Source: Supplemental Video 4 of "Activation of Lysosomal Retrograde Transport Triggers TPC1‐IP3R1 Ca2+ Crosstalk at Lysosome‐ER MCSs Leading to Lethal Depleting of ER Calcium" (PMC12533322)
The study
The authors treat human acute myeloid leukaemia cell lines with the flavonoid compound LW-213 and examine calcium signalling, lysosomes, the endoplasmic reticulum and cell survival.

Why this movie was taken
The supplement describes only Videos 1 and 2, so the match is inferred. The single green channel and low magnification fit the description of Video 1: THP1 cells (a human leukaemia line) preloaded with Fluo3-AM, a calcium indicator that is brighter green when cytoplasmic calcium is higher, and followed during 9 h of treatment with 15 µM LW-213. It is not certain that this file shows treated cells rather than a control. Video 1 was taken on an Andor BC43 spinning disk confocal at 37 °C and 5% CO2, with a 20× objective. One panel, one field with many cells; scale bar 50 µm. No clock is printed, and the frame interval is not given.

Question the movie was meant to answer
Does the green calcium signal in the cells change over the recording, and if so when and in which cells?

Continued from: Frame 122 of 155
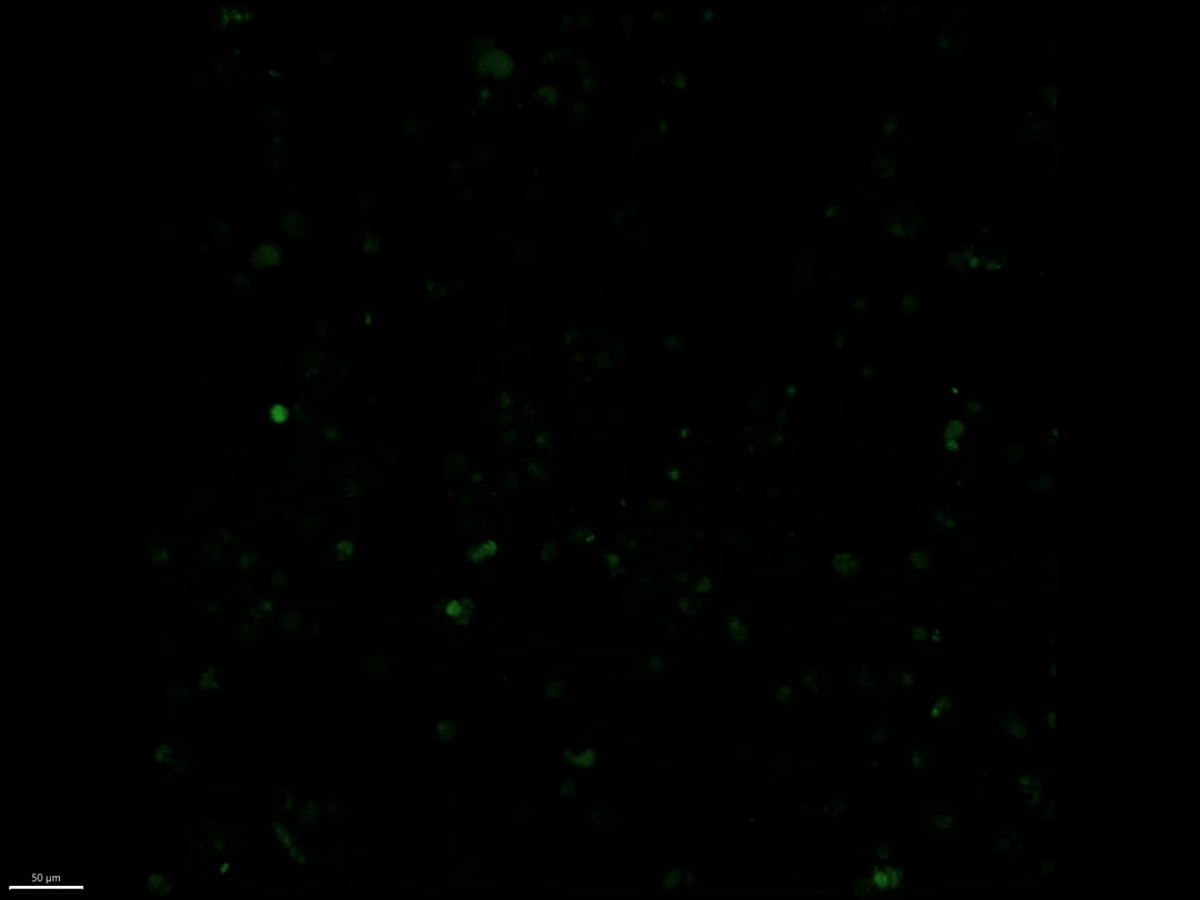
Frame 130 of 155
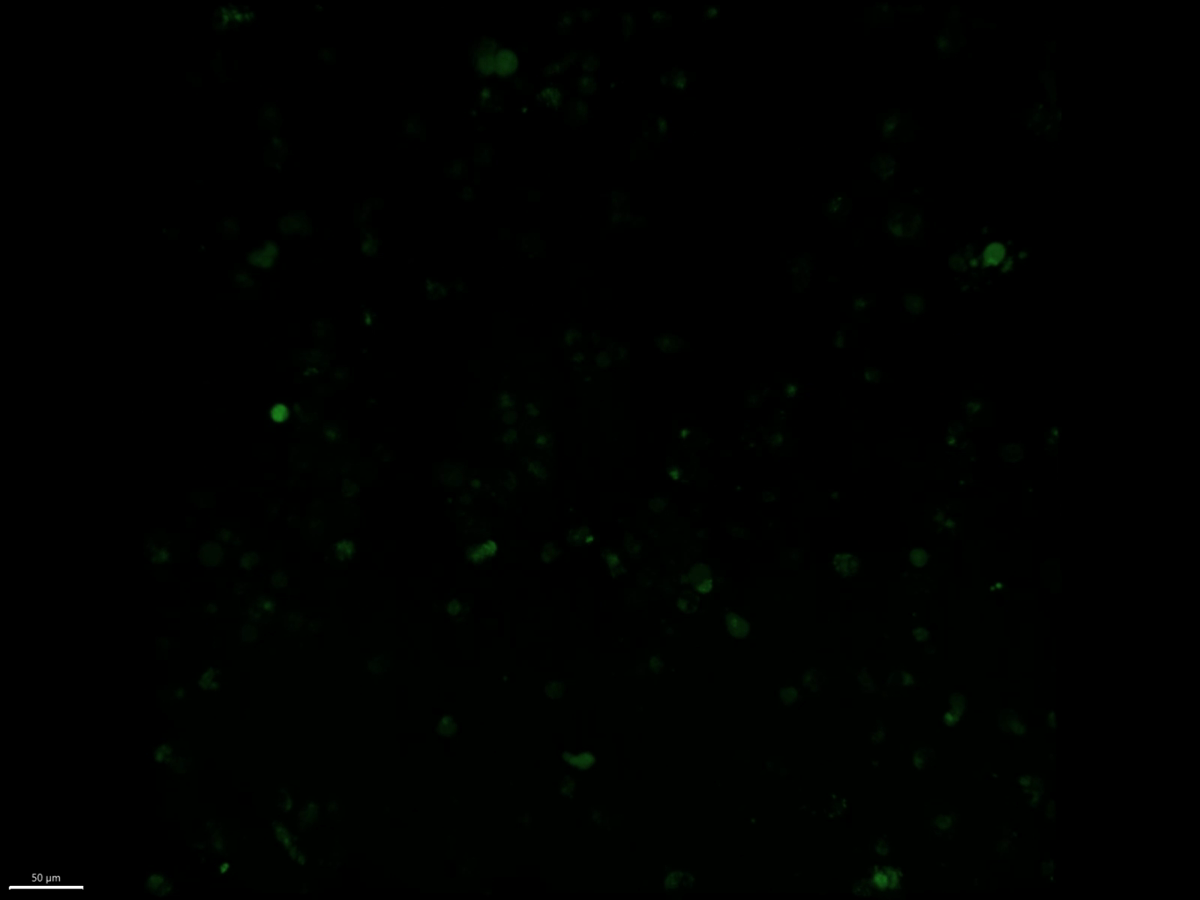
The cells keep entering and leaving the calcium-high state independently, and one at upper right shows the signal spreading from specks to the whole cell. It is only a row of specks at frame 123. A faint round body surrounds some of them by 125, and by 130 it is evenly bright with small fragments or blebs beside it. Cytosolic calcium probably rises as entry or store release outruns the pumps, possibly with dye escaping from vesicles. A speckled cell right of centre begins the same course by 129.

The blebbing candidate below the middle pair loses both its round body and its lobes by 125, leaving a dim remnant. This favours one dying cell over two neighbours. A round cell at the right fades by 125 and is reduced to specks by 129, again consistent with dye leak.

The ramp cell's remnant, however, regains nearly twice its signal at 125–129 without changing size. It had therefore kept some dye, and part of its earlier dimming may have been calcium clearance rather than rupture.

The abruptly brightened left cell remains bright, so retention varies. The crescent below centre regains signal, which suggests its membrane still holds dye. The middle pair, without flaring, has risen by about two fifths since frame 1.

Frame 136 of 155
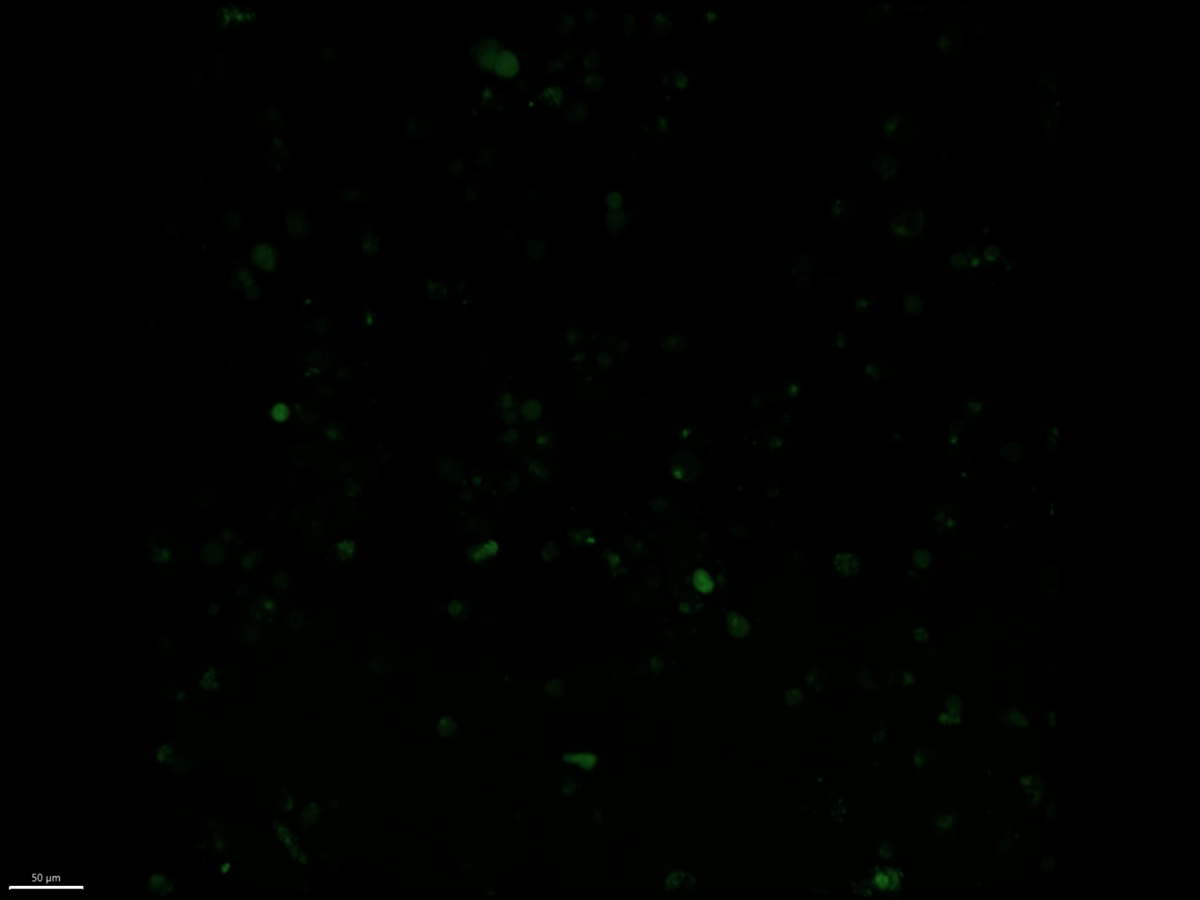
Cells are still passing independently through the calcium-high state, and three now show different stages of it. Right of centre, the speckled cell fills with Fluo3 signal by frame 132 and is compact and evenly bright by 136. Just above it, a cell visible only as a speck shows a faint, wide body around that speck at 136, probably the start of the same course. The upper-right cell shrinks at 132 and is reduced to dim remnants by 136, which again fits membrane failure and dye loss.

Because the faint stage is wide and the bright stage compact, shrinkage may concentrate the dye and add to the brightness. Yet the signal summed over the speckled cell also grows severalfold between 129 and 136, so concentration alone does not explain it; calcium, or dye freed from vesicles, must contribute.

A central cell flares at 132 and is already weaker at 136, while another brightens higher up against a fainter neighbour. The upper-left long-bright cell becomes round again and keeps its signal. The left cell loses about a quarter of its signal between 130 and 132 at unchanged size, then nearly levels off, which suggests modest calcium clearance or slight dye loss rather than rupture.

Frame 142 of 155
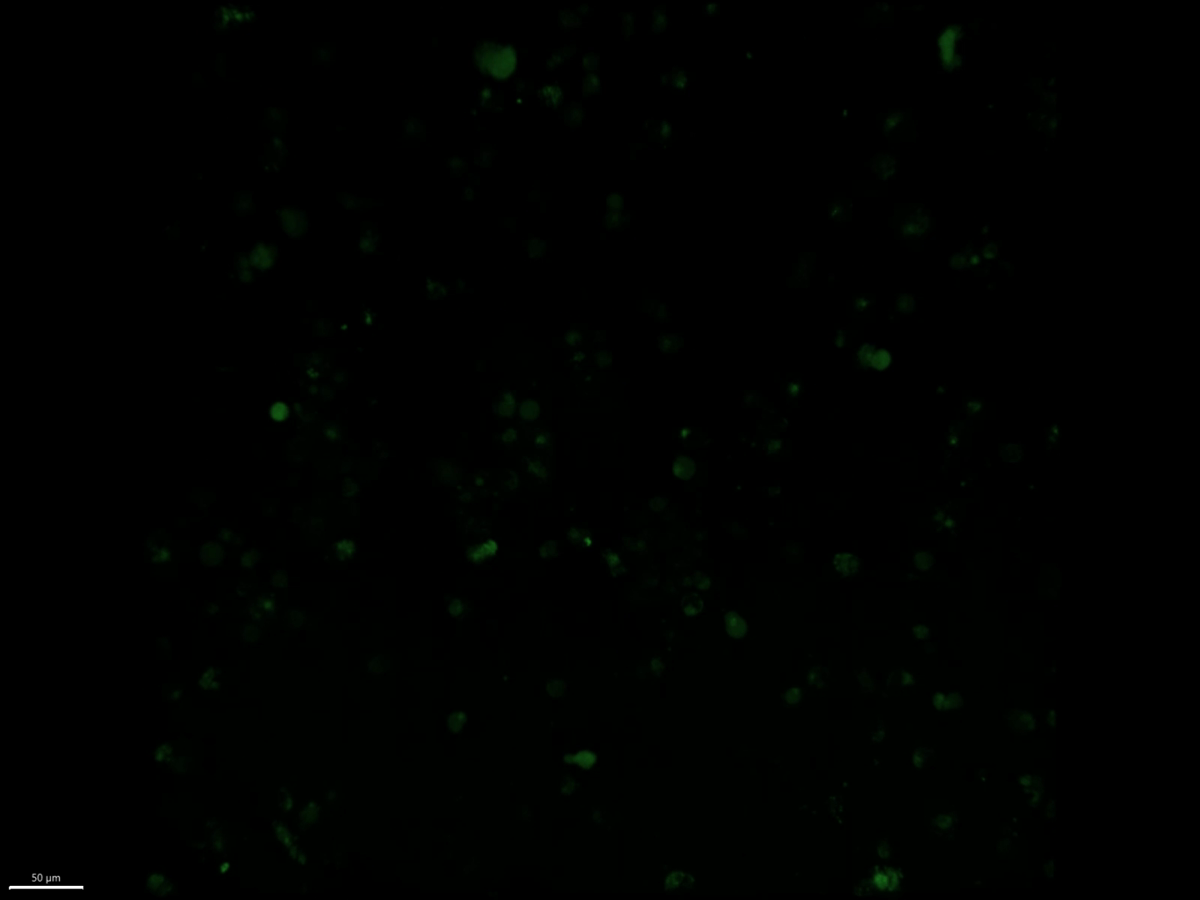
Cells keep entering and leaving the calcium-high state independently, and one right of centre completes the course begun at frame 136. Its faint, wide body is evenly filled with Fluo3 signal by frame 138, then smaller and dimmer by 142. Dimming while shrinking cannot come from dye concentrating, so this cell is probably leaking dye or clearing calcium. The compact bright cell below it is still bright at 137 but a dim remnant by 138, which favours membrane failure.

Farther right, a speckled cell gains a faint, wide body by 138 and is bright and two-lobed by 142, from blebbing or a bright neighbour. An elongated cell near the upper right corner brightens between 140 and 142.

Beside the upper-left long-bright cell, small round bodies that were dim at 136 flare at 138 and fade by 142. They were already visible as a separate dim neighbour, so they are probably not blebs of the long-bright cell, whose own body keeps its signal. The left cell holds, and the typical stationary cell is now about half again as bright as at frame 1.

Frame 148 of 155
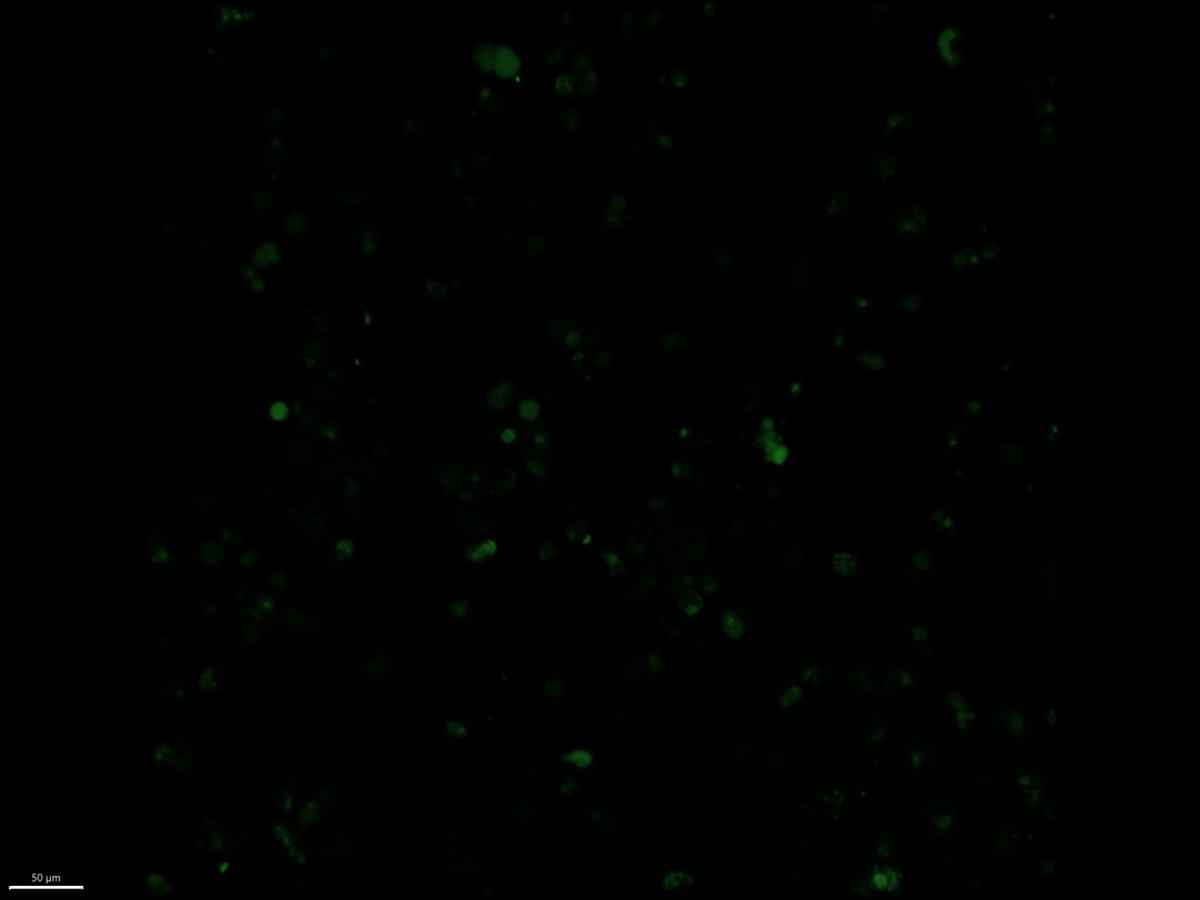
Single cells still enter a calcium-high state one by one, and one right of centre shows its most dramatic form. It is a speck with faint mottling around it at frame 144, and by 148 it is a bright cluster of round lobes. This fits a cytosolic calcium rise with blebbing, as contraction pushes membrane through a weakened cortex. However, the cluster spans about 30 µm, so a second cell may be included.

The two-lobed cell farther right loses signal from both lobes by 144. Their joint fading favours one blebbing cell over a bright neighbour, with dye leak or calcium clearance following. The round cell right of centre is reduced to a dim, specked remnant.

Above the middle pair, one round cell brightens and a mottled neighbour becomes compact and evenly bright by 148, perhaps through shared stress or chance. The upper-right elongated cell bends into a crescent but keeps most of its signal. The left cell holds. Most other cells show no flare, but they are no longer at their starting level: about four in five stationary cells are at least a fifth brighter than at frame 1.

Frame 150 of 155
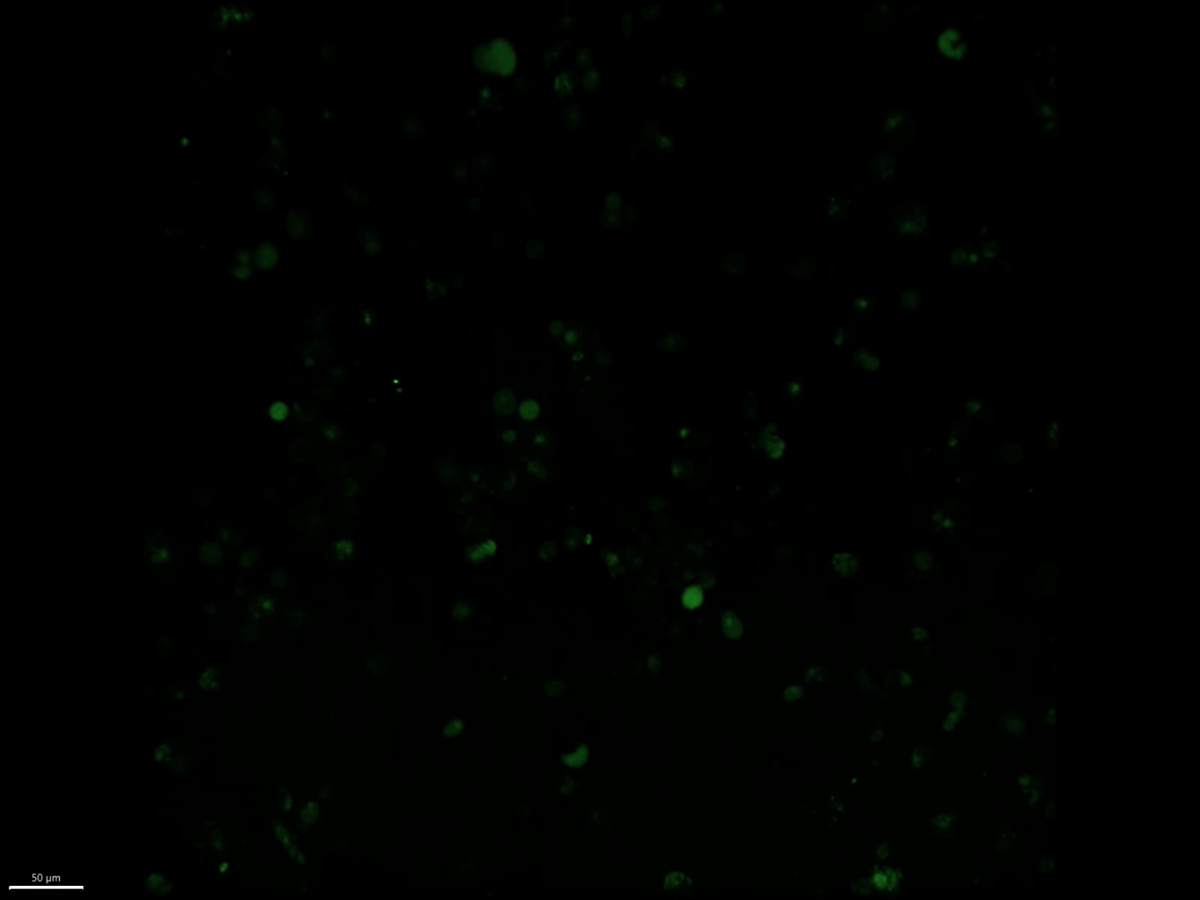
Individual cells are still losing calcium control independently, and a cell right of centre, below the blebbing cluster, now switches state. At frame 149 Fluo3 marks mainly its rim and a few specks; by 150 it is round, evenly filled and the brightest cell nearby. Its outline hardly shrinks, so dye concentration explains little of this rise. Calcium entry or store release probably outran the pumps, perhaps with dye released from vesicles. With no new image between, the true speed is unknown.

The blebbing cluster dims and shrinks by 150, its lobes fading together. This favours one dying cell over the two I allowed for, with membrane failure likely. Above the middle pair, the compact cell fades while its round neighbour stays bright, so their shared stress has different outcomes, or there was none.

The upper-right crescent curls tighter and the long-bright lower cell becomes a crescent, both keeping signal, so these cells probably remain intact and may be actively changing shape. The left cell and middle pair hold.

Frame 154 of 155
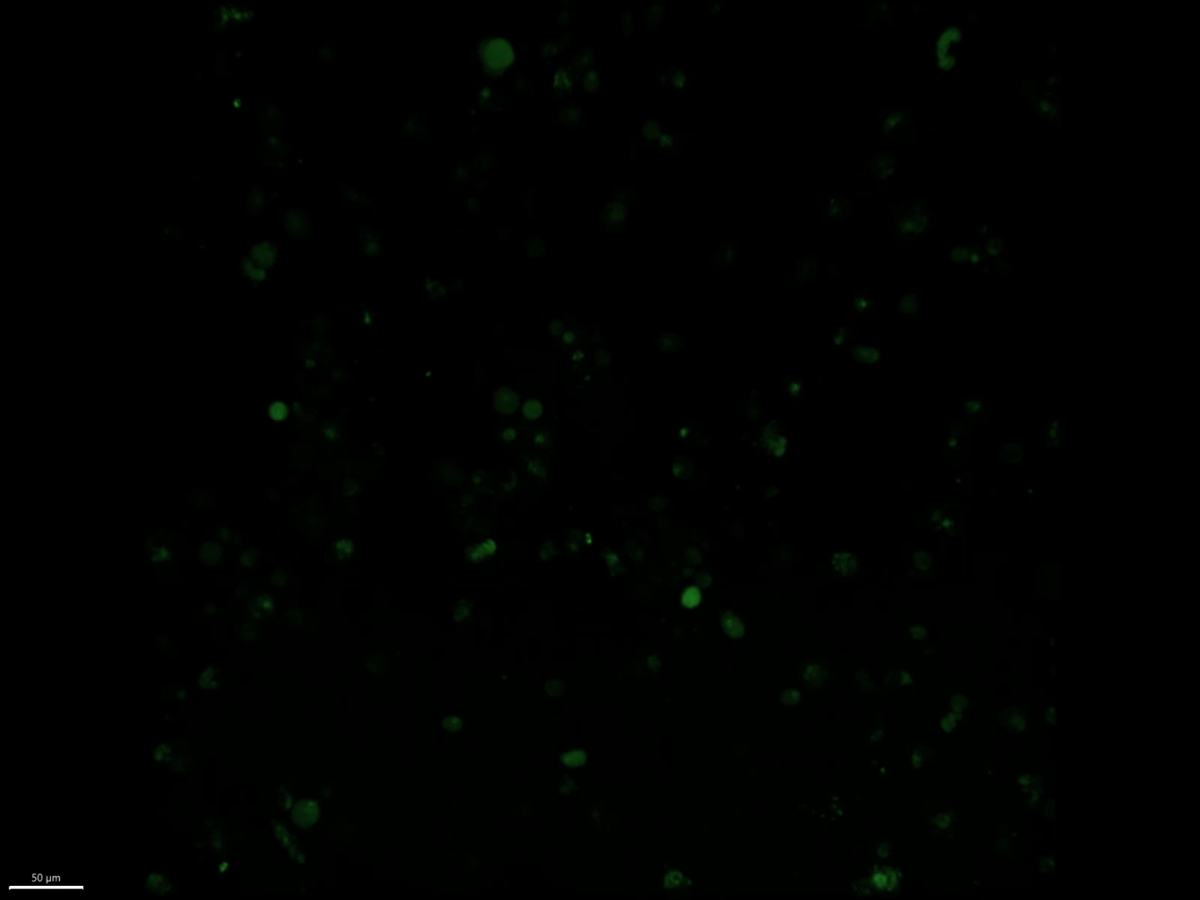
Individual cells are still entering the calcium-high state independently near the end of the recording. At lower left, a small mottled cell becomes wide, round and evenly filled with Fluo3 signal by frame 153. A speckled cell at lower right also fills out, though more faintly. Because both signals spread as the lit area widens, dye concentration cannot explain them. Calcium entry or store release probably outruns the pumps, perhaps with swelling and dye freed from vesicles.

The cell that brightened at frame 150 stays bright and becomes slightly oval, so its membrane probably still holds dye. The blebbing cluster above it shrinks a little further. The upper-right crescent opens into a long curve, and the lower crescent becomes oval. Both keep signal through these reversals, which suggests intact cells with a working cytoskeleton, although turning could contribute.

The culture as a whole is brighter than at the start. The typical stationary cell is up by about 65% and the middle pair by about half, and this came as a slow climb, not a wave. Calcium may be rising broadly, with single cells tipping into large episodes on top, though continuing dye conversion or slow imaging drift could lift every cell. Without a control or death marker, LW-213 cannot be assigned as the cause.

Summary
These cells, probably THP1, keep cytosolic calcium low by pumping it out or into stores; Fluo3 brightens when entry or release outruns the pumps. At frame 1 most cells were dim, with a few bright or speckled ones. Two changes follow. First, nearly the whole culture brightens slowly: the typical stationary cell is about a quarter brighter by frame 83 and 65% brighter by 154, and even the motionless middle pair gains about half. Second, from about frame 19, single cells flare independently, and large flares become several times more frequent by the last fifth of the movie. Several cells went from specks to an evenly filled body, then shrank to a dimmer one within a few frames (lower right, 45–56; right of centre, 136–142). This fits a calcium rise followed by membrane failure; in ferroptotic cells, calcium rises and cells round before rupture releases a related dye [PMC8167089]. Some remnants brightened again (upper pair, 80–83; ramp cell, 125–129), so not every fading cell had ruptured. Some lobed cells looked as if they were blebbing (101–106, 148–150). Others kept most of their signal: the left cell from 118 to 154, and the crescent-forming cells.

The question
Yes, Fluo3 signal changes, at two levels. Across the field, total cell signal rises about fivefold and detectable bodies about double (roughly 80 to 165), steadily rather than as a wave. In single cells, flares begin at 15–22 and recur at 63, 87, 101–104, 118, 148–150 and 153–154; many end in dimming, while some last to the end. The shared rise could be calcium, continuing dye conversion or slow imaging drift: empty background does not brighten, but the display may hide it. Fluo3 is not ratiometric, so volume, leakage and focus also matter. Another field of the same kind from this study (Video 3) stays nearly flat for half its length, then brightens about fivefold; neither is labelled treated or control. The movie therefore cannot show that LW-213 causes the changes.

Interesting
1. Specks often precede whole-cell signal (123–130, 136–142). Vesicles, perhaps lysosomes, may release calcium or trapped dye before the cell fails. The sequence is fairly clear; its cause is uncertain. Imaging a lysosome marker and a galectin-3 damage reporter alongside a genetically encoded cytosolic calcium sensor would separate these.

2. Cells differ in how long they stay bright: some collapse within one new image, while the left cell holds for at least 36 frames, about two hours if the movie spans 9 h, despite losing about a quarter of its signal near 132. Membrane integrity or calcium clearance may set the outcome. The difference is clear, but its link to survival is a guess. Propidium iodide and annexin V, tracked per cell, would test it.

3. Flares grow more frequent as the baseline climbs. A slow shared calcium load may bring cells one by one to a failure threshold, although a general gain in brightness could produce the baseline alone. My confidence is moderate. A ratiometric calcium sensor, with untreated and calcium-chelated cultures imaged identically, would test it.

